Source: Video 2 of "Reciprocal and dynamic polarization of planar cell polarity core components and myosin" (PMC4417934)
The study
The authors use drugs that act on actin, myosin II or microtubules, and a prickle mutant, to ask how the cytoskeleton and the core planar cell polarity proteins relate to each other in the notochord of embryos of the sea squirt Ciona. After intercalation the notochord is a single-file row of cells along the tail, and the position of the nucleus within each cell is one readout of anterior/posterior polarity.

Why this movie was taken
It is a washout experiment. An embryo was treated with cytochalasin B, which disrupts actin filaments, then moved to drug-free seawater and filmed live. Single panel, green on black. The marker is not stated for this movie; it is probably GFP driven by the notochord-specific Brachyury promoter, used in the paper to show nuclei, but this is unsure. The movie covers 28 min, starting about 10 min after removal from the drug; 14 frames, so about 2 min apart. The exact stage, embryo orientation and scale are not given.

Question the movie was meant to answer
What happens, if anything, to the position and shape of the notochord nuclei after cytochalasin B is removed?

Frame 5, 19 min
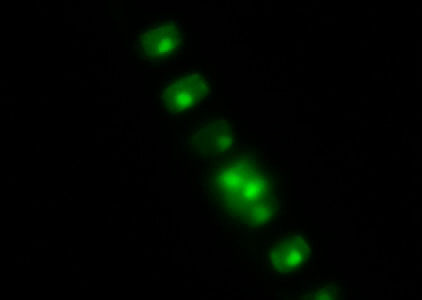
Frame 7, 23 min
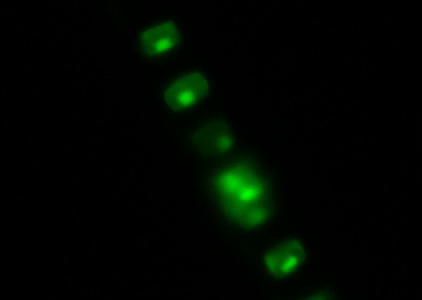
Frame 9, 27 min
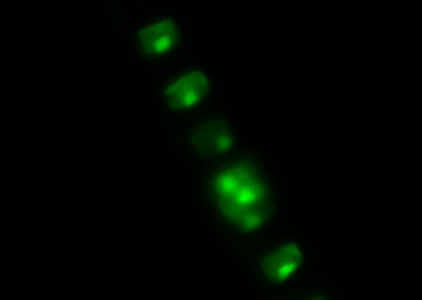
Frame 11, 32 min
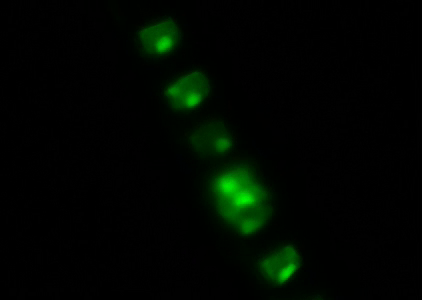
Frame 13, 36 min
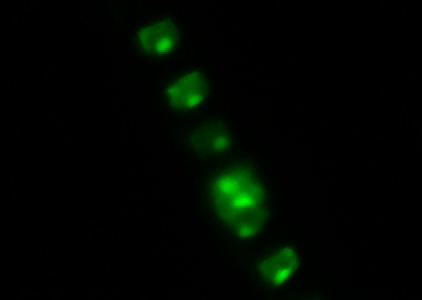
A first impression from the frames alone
Flattening and repositioning of the nucleus occur in opposite order in two cells. Seen: the second-to-last cell's nucleus narrows into a bar by 21-23 min, then keeps advancing toward the end face until about 32 min. The second cell's nucleus advances while compact (about 25-32 min) and becomes a bar only at 34-38 min. Inference: if flattening were only the result of being pushed against a wall, it should always follow arrival. The reversed order suggests two separable processes, for example squeezing or side-pull on the nucleus itself and transport along the cell. A disc-shaped nucleus turning edge-on could mimic flattening in either cell.

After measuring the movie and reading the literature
Nuclei move and flatten on unequal schedules
As sea squirt notochord cells recover from an actin-blocking drug, each nucleus moves to one end of its cell and usually becomes bar-shaped; in one of three measurable cells the move came first and in the other two it happened at about the same time as the flattening, so a true reversal of order is not shown.

The test this claim most needs, a 3D view of nuclear shape and wall contact, cannot be run on this movie. The substitutes are mixed, and one went against my reading.

Notochord nuclei normally lie posterior and flattened. Cytochalasin B rounds and detaches them, and on washout they return and flatten, as the source paper states. The first reader saw opposite orders in two cells.

The raw descriptions hold. In the second-to-last cell a bar is present at frames 7-8 (width/thickness 1.9-2.2) and the leading edge then closes from about 4.7 to about 3 px. In the second cell the nucleus advances at frames 8-12 with width/thickness below 1.3 and is a bar at frames 13-14.

"Opposite" depends on the ruler. Using the nuclear centre, position leads shape in 1 of 3 cells (second cell, +2.7 frames at half-change), and in 2 of 3 the two coincide within about one frame. Using the leading edge, the second-to-last cell is shape first by about 2 frames at 50-70% but not at 30%. Thinning itself pulls that edge back, so I weight the centre. The second cell's lag is also soft: it shrinks to 0.6-1.5 frames by thickness, and a fifth of variants reverse it at 30%.

Did flattening precede contact? I first argued that the apparent gap was contact plus blur. A toy projection does not support that: a touching bar gives 2.1-3.8 px, while the second-to-last cell shows 4.6-4.8 px at frames 7-8 and the first cell 4.0-5.1 px. The toy omits end-face tilt, and that cell's edge is broad, so contact remains unresolved.

The flattening is probably real in the second-to-last cell: blur does not remove it and the long axis grows, unlike a rigid disc turning. A refocus at frames 4-5 coincides with its start. In the second cell the bar thins without lengthening, so tilt is open.

What is seen: in one embryo, projected wall distance does not fix nuclear shape. What is untested: force, contact, and whether squeezing and transport are separate.

Video 1 cannot test order, since its nuclei start round. By eye, Fig 6A is this same second-to-last cell, with time labels that disagree with the movie legend. Fig 7H shows recovery of nuclear position without microtubules, so transport along microtubules is an unlikely second process. The paper reports moving and flattening, not their order. Of the papers found, none seen times the two in notochord. What is left as new is a three-cell timing difference, of modest interest.

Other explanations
1) Disc turning edge-on, or tilt/focus change, as main cause (about 0.25; likely contributes). For: refocus at f4-5; c5 W/T wavers 2.2, 1.7, 2.2, 1.8; c2's bar thins without lengthening and its excess signal falls from 461-639 (f1-8) to 287-436 (f9-14). Against: c5's long axis grows from about 13.3 to 14.3-16.2 px, c1's from 12.4 to about 13.9, which a rigid disc should not do. Caution: excess signal is also unstable in c5 (684 to 238 to 481), so it is weak evidence for tilt in c2.
2) Two separable processes, squeezing or side-pull plus transport (about 0.25). For: c5 f5-8 shape change at constant gap, and the toy test above; c2 travel ahead of shape. Against: centre and shape times coincide in 2 of 3 cells; the only clear lag is in the cell whose bar is least secure.
3) Measurement noise alone: rejected for the changes themselves (f1-4 W/T scatter about 0.05 against changes of 0.4-1.2), possible for the last 1-2 px of c5 advance.

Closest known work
PMC4417934 (source, opened by passages plus Figs 1, 4-7): nearest; the same movie and the same move-and-flatten recovery. Left as new: only the per-cell relative timing, n = 3 cells. PMC3913557 (opened by passages): nucleus of apparently constant volume becomes positioned against the posterior membrane in normal elongation; no washout or shape timing. PMC4612727 (opened by passages): posterior nucleus as polarity readout; no flattening timing. PMC7661463 (opened by passages): review, mechanism of posterior nuclear location unclear. PMC6726894 (abstract only): myosin II-dependent nuclear flattening in cultured cells, replaced by external compression; no transport along a cell. PMC8730821 (abstract only): nucleus shaped by viscous stress transmitted from moving cell boundaries; would allow flattening without wall contact; not notochord.

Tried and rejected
In-plane defocus as sole cause of c5's bar: rejected, though Gaussian blur is not true out-of-plane optics. My first argument that the f7-8 gap in c5 is merely contact plus blur: not supported by the toy projection, withdrawn. Rigid disc rotation: disfavoured in c5 and c1, open in c2. Step-by-step lag correlations: inconsistent (shape leads by one frame +0.65 in c1, -0.60 in c2, 0.02 in c5; position leads 0.38, 0.13, 0.18), no usable result. Crowded middle nuclei and the bottom cell: overlap or leave the field, not counted. Second Video 1 cell: edge measure failed; several automatic seeds there were not nuclei. Numerical matching of Fig 6A: not possible, figure files are not in the sandbox.

